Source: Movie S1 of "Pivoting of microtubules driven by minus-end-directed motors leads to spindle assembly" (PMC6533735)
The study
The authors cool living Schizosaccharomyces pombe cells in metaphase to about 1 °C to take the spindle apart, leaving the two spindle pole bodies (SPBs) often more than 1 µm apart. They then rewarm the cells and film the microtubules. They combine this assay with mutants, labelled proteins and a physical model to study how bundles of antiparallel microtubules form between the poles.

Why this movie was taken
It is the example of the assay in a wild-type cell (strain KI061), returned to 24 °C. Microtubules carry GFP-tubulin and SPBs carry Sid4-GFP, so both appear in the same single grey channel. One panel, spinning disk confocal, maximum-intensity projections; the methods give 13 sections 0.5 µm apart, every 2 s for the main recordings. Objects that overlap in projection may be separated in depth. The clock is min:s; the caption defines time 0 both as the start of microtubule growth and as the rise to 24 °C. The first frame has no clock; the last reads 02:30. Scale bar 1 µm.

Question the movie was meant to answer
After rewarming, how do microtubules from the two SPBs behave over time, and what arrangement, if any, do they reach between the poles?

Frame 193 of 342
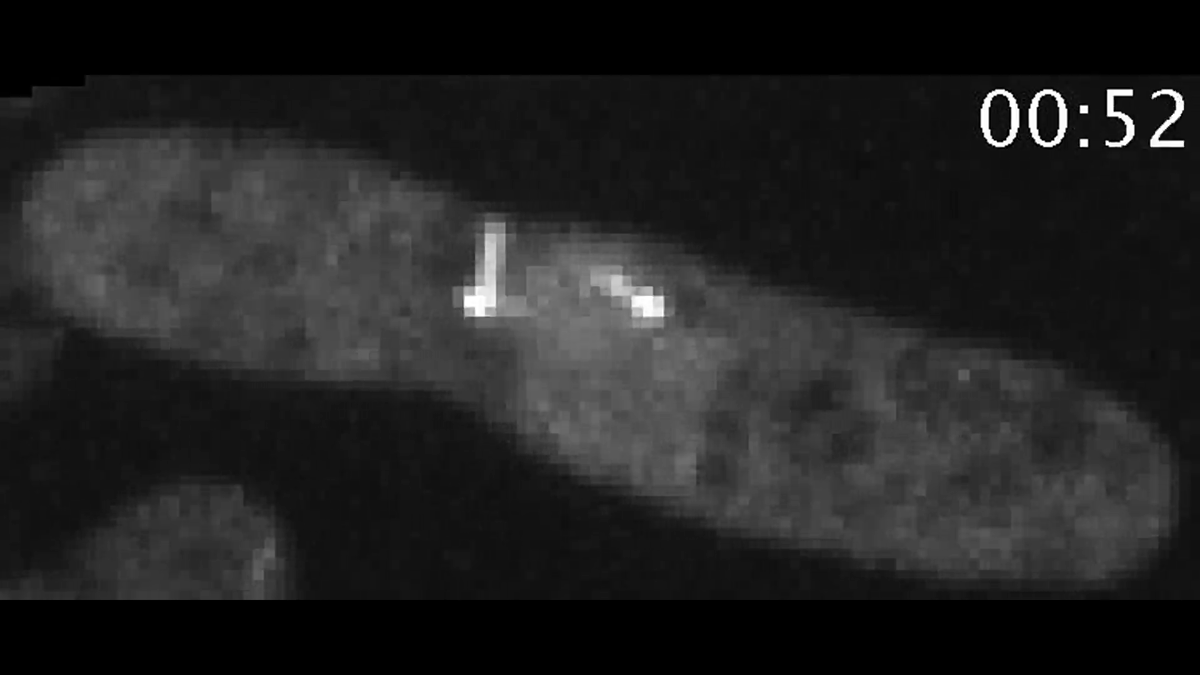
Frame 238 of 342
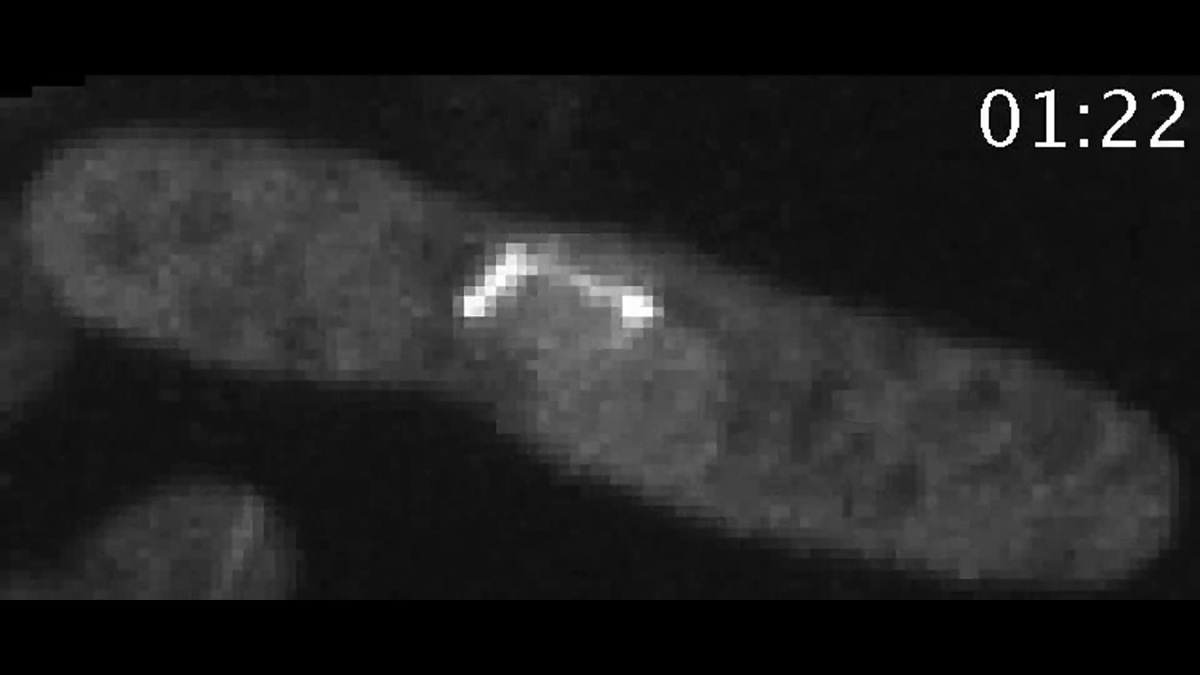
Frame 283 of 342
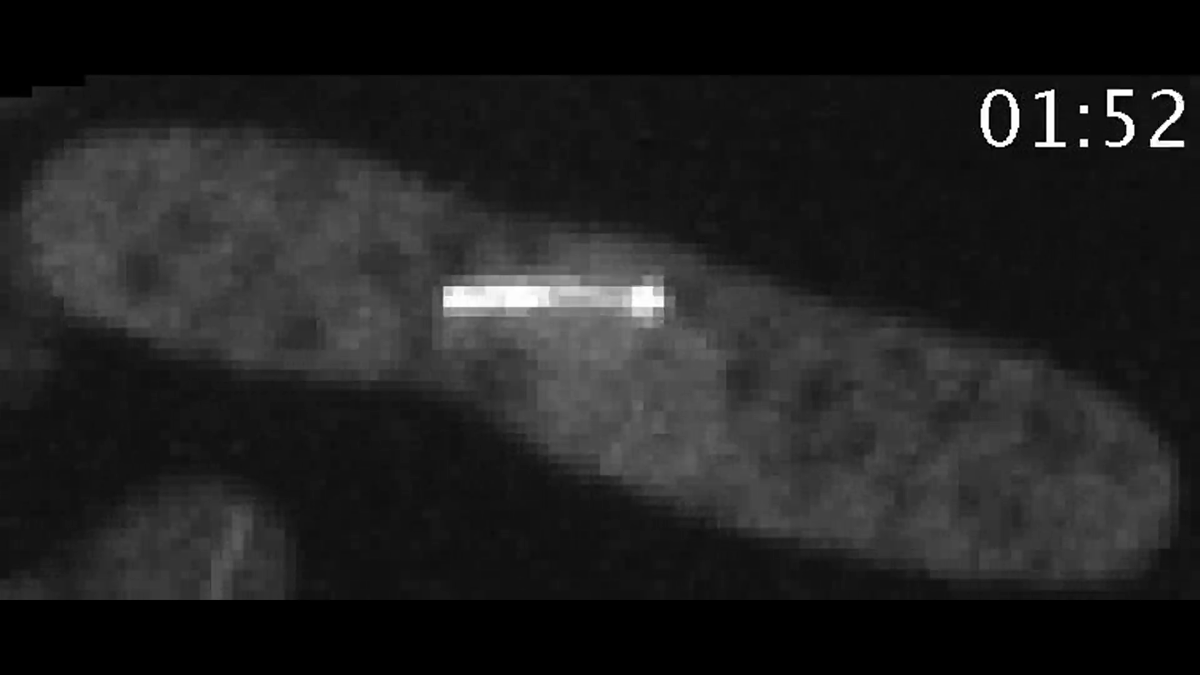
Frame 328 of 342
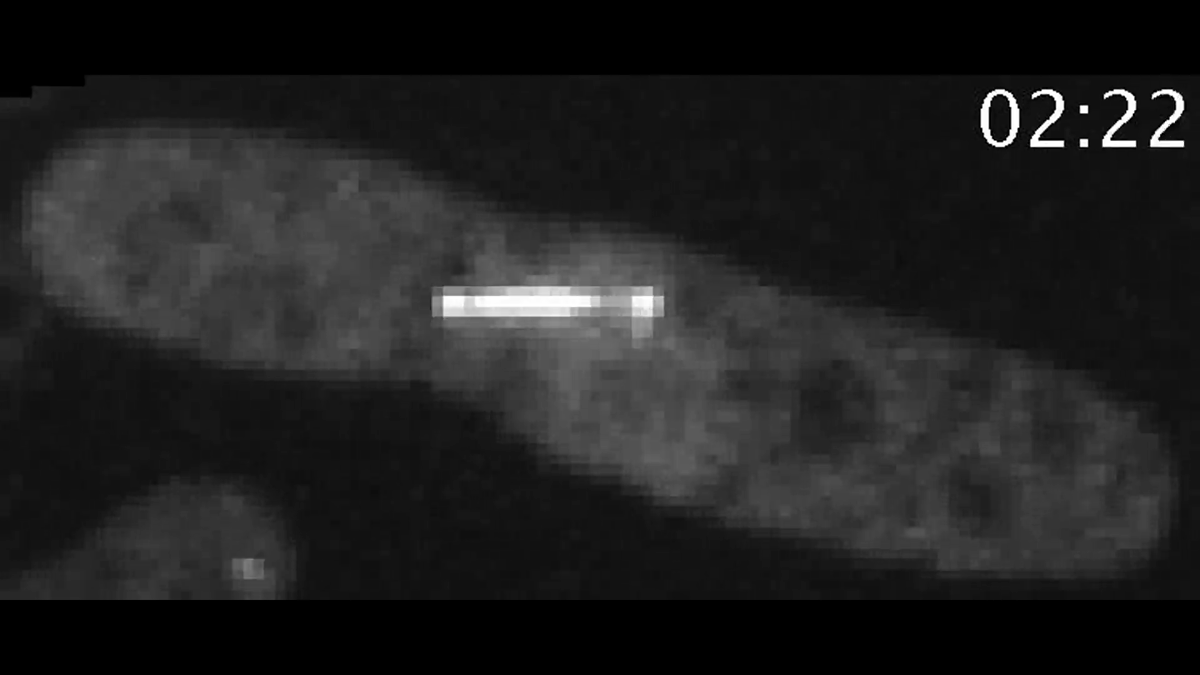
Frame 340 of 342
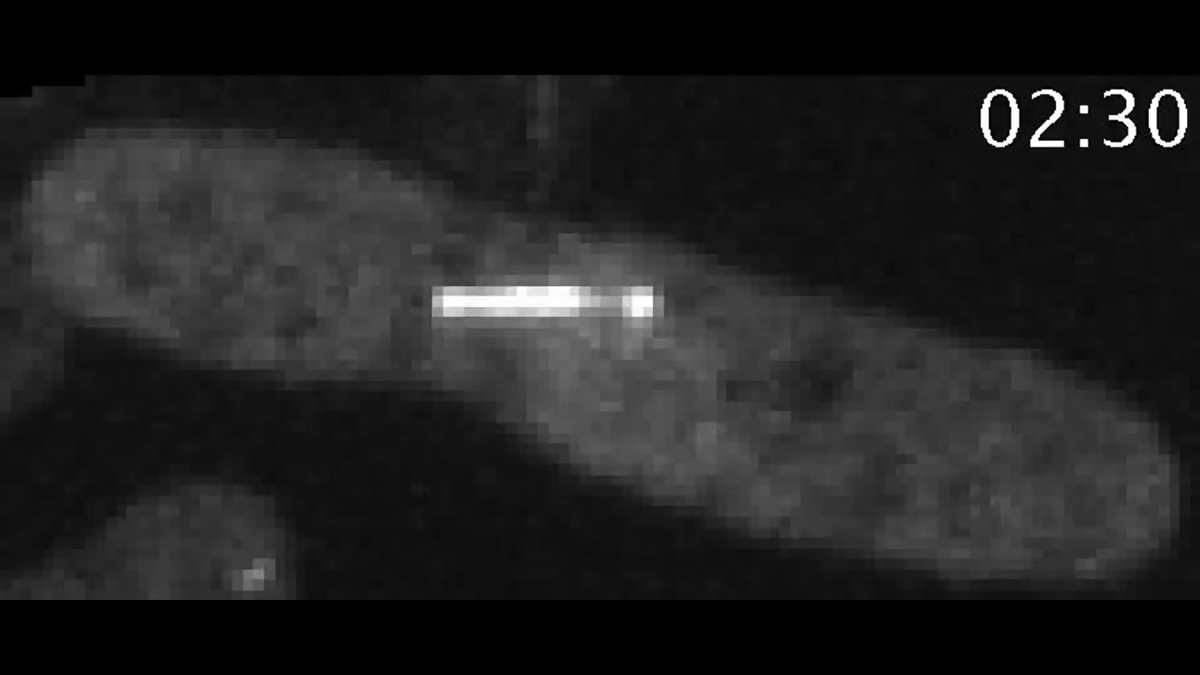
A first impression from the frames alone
The left pole and much of the bright half-bundle end up beyond the main body of the nucleoplasm, as if the bundle had pushed out the nuclear envelope. Seen: before warming, both SPBs sit at the margin of the nuclear glow. As the bend opens (about 01:30 to 01:38) the left SPB moves outward, while the left limit of the glow stays put or retreats toward the right SPB. From 01:38 to 02:30 roughly the left third to half of the bundle overlies a region dimmer than the nucleoplasm. Known: fission yeast mitosis is closed and the SPBs sit in the envelope, so an outward-moving pole should carry envelope with it. Inference: a stiff bundle of several microtubules has drawn out a narrow envelope protrusion at one pole only, possibly because that pole carries the stronger bundle. This would make reassembly a mechanical test of the envelope. Alternatives are nuclear rotation or drift in depth, a dim nuclear subregion such as the nucleolus under the bundle, or the rod lying on the cytoplasmic face.

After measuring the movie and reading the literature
One spindle pole ends up beyond the nucleus
In one rewarmed fission yeast cell (1 of 1), one spindle pole and the bundle attached to it end up about 1.6 micrometres beyond the main glow of the nucleus, possibly inside a drawn-out part of the nuclear envelope, which was not labelled; over half of that shift comes before the bent bundle straightens.

The test that would decide this, a labelled envelope or single z-sections, was not filmed, and the evidence is one pole of one cell.

Fission yeast keeps its nucleus closed in mitosis, with both spindle poles set in the envelope. The first reader saw the left pole and part of its bundle end beyond the bright nucleoplasm. The pixels bear this out: the left pole goes from about 0.4 µm to about 1.6 µm outside the nuclear margin (scale from Fig. 1b). A second measurement agrees, cell tips are steady and thresholds hardly matter.

The timing was only partly right. More than half of the added offset is present before the bend opens. In that first phase both poles shift left together. Around 01:25 to 01:37 the bend straightens, the poles move apart by about 0.43 µm and the left pole does most of the moving.

What holds the left pole out there is inference. Rolling the nucleus cannot put an envelope-bound pole outside a rounded outline, though it may explain the shared early drift. After opening, a faint glow lies under the outlying half-bundle in 25 of 25 sampled images, against 0 of 41 earlier, and almost never above it. That fits nucleoplasm drawn out with the pole. Three results go against it: the glow is missing in the first phase although the pole is already outside; it is one-sided; and it dips before reaching the nucleus, so I no longer claim a smooth taper. A dim nuclear region, a rod on the cytoplasmic face or a faint extra microtubule remain open. I put a drawn-out envelope at about 55%. The reader's cause, a stiff bundle pushing, could fit only the second phase and is untested.

It did not recur in the one testable other movie: in MOESM4 no one-sided projection forms, and the slight late excess is on both sides. The cut7ts movie is ambiguous.

The paper prints this cell in Fig. 1b, where the outward step is visible, without comment on nuclear shape in the passages found. It models a hard spherical envelope, and Fig. 2e reports constant pole distance in 14 cells, from which this cell departs.

Envelope tethers made by microtubule bundles are known in this yeast (PMC1993828), at ends without an anchored pole. What is left as new is a marked pole leading the projection during spindle rebuilding: a modest, unconfirmed case of a known kind.

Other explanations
1. Dim nuclear subregion (e.g. nucleolus) filling the left zone in a rounded nucleus, about 15%. For: no nucleolar or envelope marker; nuclear glow uneven. Against: the pole ends where the signal was at or below cytoplasm before warming (about -0.5 normalised).
2. Nuclear roll or sideways shift alone, about 12%. For: both poles first drift left together and the right SPB ends inside the margin. Against: cannot put an envelope-bound SPB outside a rounded outline. Likely a contributor to the first phase.
3. Rod on the cytoplasmic face or SPB detached from the envelope, about 14%. For: the half-bundle leaves the glow; at 0:46-0:52 its near-vertical microtubule already lies beside the glow; no glow around the pole in the first phase. Against: that microtubule then aligns with the right pole's microtubule, which lies over the nucleus.
4. Drift, bleaching, saturation or projection artefact, about 4%. Against: steady cell tips, three thresholds agree. Nuclear level falls 109 to 87 and cytoplasm 86 to 61, so the edge stays visible.

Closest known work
PMC1993828 (Lim et al. 2007, opened) is nearest. Same: microtubule bundles in the fission yeast nucleus draw out one or two envelope tethers, one-sided in abnormal mitosis. Differs: there the tether forms at an end without an SPB or not anchored to it, and the SPB end keeps normal curvature. Left as new, if real: a Sid4-marked pole in a cell wild type for motors leads a one-sided projection during spindle rebuilding.
PMC12871194 (preprint, opened): the envelope compresses the spindle through SPBs; cerulenin and optical trap, no regrowth assay, no one-pole projection in the passages read.
PMC2953530 and PMC6829894: search results only, not opened.
PMC6533735 is the source.

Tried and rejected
Stage drift. Threshold choice. Bundle blur as the faint glow (1 of 25 images above against 25 of 25 below). A second filament: no separate peak, but one merged with the bundle's flank is not excluded. Smooth taper: suggested by smoothed contours, weakened by the dip in a check, so no longer claimed. SPB columns of a check used a threshold scaled to a cytoplasm box that darkened with vacuoles; discarded for checks. Some 65% right-edge values in a check (about 60-61) caught a bright patch and were ignored. Pixel-period search on MOESM4 failed; its margins are in movie pixels and vary by tens of pixels.

